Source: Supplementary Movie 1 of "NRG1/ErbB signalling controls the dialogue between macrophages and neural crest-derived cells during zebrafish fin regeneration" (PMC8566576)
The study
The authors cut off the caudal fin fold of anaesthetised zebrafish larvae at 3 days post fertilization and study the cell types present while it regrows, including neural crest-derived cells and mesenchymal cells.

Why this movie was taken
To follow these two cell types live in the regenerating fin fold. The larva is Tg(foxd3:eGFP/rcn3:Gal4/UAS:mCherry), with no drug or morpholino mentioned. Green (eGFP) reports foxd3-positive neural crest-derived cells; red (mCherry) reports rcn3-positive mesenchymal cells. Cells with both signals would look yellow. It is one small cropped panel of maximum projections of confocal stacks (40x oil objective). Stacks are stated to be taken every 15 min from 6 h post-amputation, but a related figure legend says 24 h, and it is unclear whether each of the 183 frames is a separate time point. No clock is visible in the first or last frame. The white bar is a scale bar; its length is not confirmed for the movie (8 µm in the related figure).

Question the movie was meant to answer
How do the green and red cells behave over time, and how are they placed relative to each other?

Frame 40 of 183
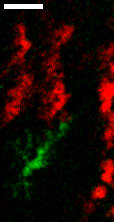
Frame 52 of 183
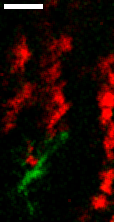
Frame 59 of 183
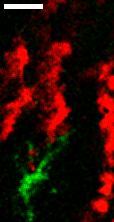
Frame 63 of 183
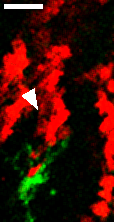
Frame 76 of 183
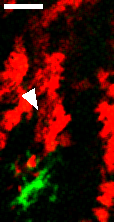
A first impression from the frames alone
Neural crest-derived cell contacts a mesenchymal cell before it divides and stays apposed through mitosis. Seen: the foxd3-positive arm reaches the lower end of a mesenchymal process by about frame 26. Apposition is visible for much of the time to frame 85. Fine branches lie at the base of the rounded cell at frames 88-89, and the cell has become two by frame 94. Branches remain at the lower daughter's base to about frame 106, although individual branches are exchanged. Established: mitotic cells loosen many adhesions, and contact-dependent or short-range growth factors can promote division. Inference: repeated short-lived contact could deliver a proliferative or survival signal to one chosen mesenchymal cell. One pair without a control cannot show causation.

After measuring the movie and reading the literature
Crest cell touches a dividing fin cell
In a regrowing zebrafish fin, one nerve-lineage cell keeps fine branches against one connective-tissue cell before, during and after it divides, which is what the authors made the movie to show, and one pair cannot tell us whether the touch caused the division.

After a larval zebrafish loses its fin fold, mesenchymal cells divide to rebuild it. This movie follows one green foxd3+ neural crest-derived cell below red rcn3+ mesenchymal cells. The reader reported that it touches one red cell before it divides and stays beside it through mitosis.

What cannot be tested comes first. Whether contact causes division needs contacted and uncontacted cells compared, or the arm removed. This is 1 dividing cell in 1 movie, with no uncontacted division in the field, and Movie 3 has no mesenchymal marker.

The division is real. The red cell rounds over frames 86-90, is two bodies at frame 91, three frames earlier than the reader's 94, and respreads. Green lies within two pixels of red in 21 of 21 frames from 86 to 106 at all thresholds. At the cell itself the gap is 0-1.4 pixels in frames 80-89 but 2.8 at frame 90. Tracked separately, the lower daughter stays within two pixels in 22-25 of 25 frames from 91 to 115 and the upper daughter in none. Touching branches shift from frame to frame, close to the resolution limit.

Several measurements weaken the claim. Contact in frames 26-57 depends on threshold and becomes steady as the recording brightens. Rotating the green cell in place also gives contact at 3 of 11 angles during rounding, and at every angle in some frames of 58-85, so closeness explains part of it. The arms later cradle a second dim red body that does not visibly divide, although its measured contact is only 7 of 25 frames.

Is it true contact? Fig. 3b, taken from this movie, shows the two colours at overlapping depth in its side view. That supports apposition without proving membrane contact.

The paper gives population evidence: after cutting, more PH3+ cells touch foxd3+ cells than not, with no such bias in uncut fins, and PH3+ counts fall when foxd3 is lost. In what I read it does not score how often non-dividing mesenchymal cells touch foxd3+ cells, and it proposes secreted NRG1 and macrophage activation.

The finding is the movie's stated purpose. Outside it, Schwann cell precursors promoting blastema proliferation in mouse digit tips is nearest. What is left is duration, branch exchange and apposition to the nearer daughter, from one pair. Real time is uncertain, because Movie 3's clock runs at 5 minutes per frame though its legend says 15.

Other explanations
1. Contact delivers a growth or survival signal to that one cell: about 10%, untested. For: apposition before and through mitosis (1 of 1), PH3+ enrichment at contacts after cutting, fewer mitoses with foxd3 loss. Against: one selected pair; no uncontacted division for comparison; early contact depends on threshold; a second apposed red body did not visibly divide; the paper proposes secreted NRG1 and macrophage activation.
2. Coincidental proximity: part of the main explanation. For: rotation also gives contact at 3 of 11 angles in 86-90 and at all angles in 58-85. Against: 8 of 11 angles give none in 86-90.
3. Projection overlap without membrane contact: about 20%, overlapping with the others. For: maximum projection. Against: side view in Fig. 3b.
4. The arms follow the cell's own retraction or a shared matrix track, so contact follows rather than drives division: not excluded, not tested.
5. Rounding is death: under 2%; two bodies respread.

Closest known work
Nearest: PMC8566576, the source paper (opened): same movie, same event, same main claim. Left as new: only duration, branch exchange and one-daughter apposition, n=1. Nearest outside it: PMC7536070 (opened in passages), a review of Johnston et al. 2016: Schwann cell precursors in the mouse digit-tip blastema promote mesenchymal proliferation by secreted OSM and PDGF-AA; same cell relation, but secreted and not filmed contact. PMC12327944 (opened in passages): cytonemes between zebrafish keratinocytes regulate differentiation and proliferation; contact by protrusions, but different cells, and loss raises proliferation. PMC7479939 and PMC9098217 (not opened): airinemes signal by contact in zebrafish. Searches gave no other paper on foxd3+ cells contacting dividing fin mesenchyme.

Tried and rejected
A fixed-threshold gap over the whole central red area was replaced because it changed with brightness and debris. In-place rotation was only partly informative. A search for an uncontacted division as control found none. The apparent loss of contact at frames 109-111 and 113 was rejected after tracking daughters separately: it was a mask failure. 'Only contacted cells divide' was rejected as untestable: a second apposed red body did not visibly divide, though it is dim and may be only part of a cell, and its automatic contact count was 7 of 25. Single-branch tracking was not attempted (branches 2-3 px wide). Conversion to microns was not used: with the stated 8 micron bar (about 39 px) the rounded cell would be about 4 x 6.5 microns, which looks too small (inference).

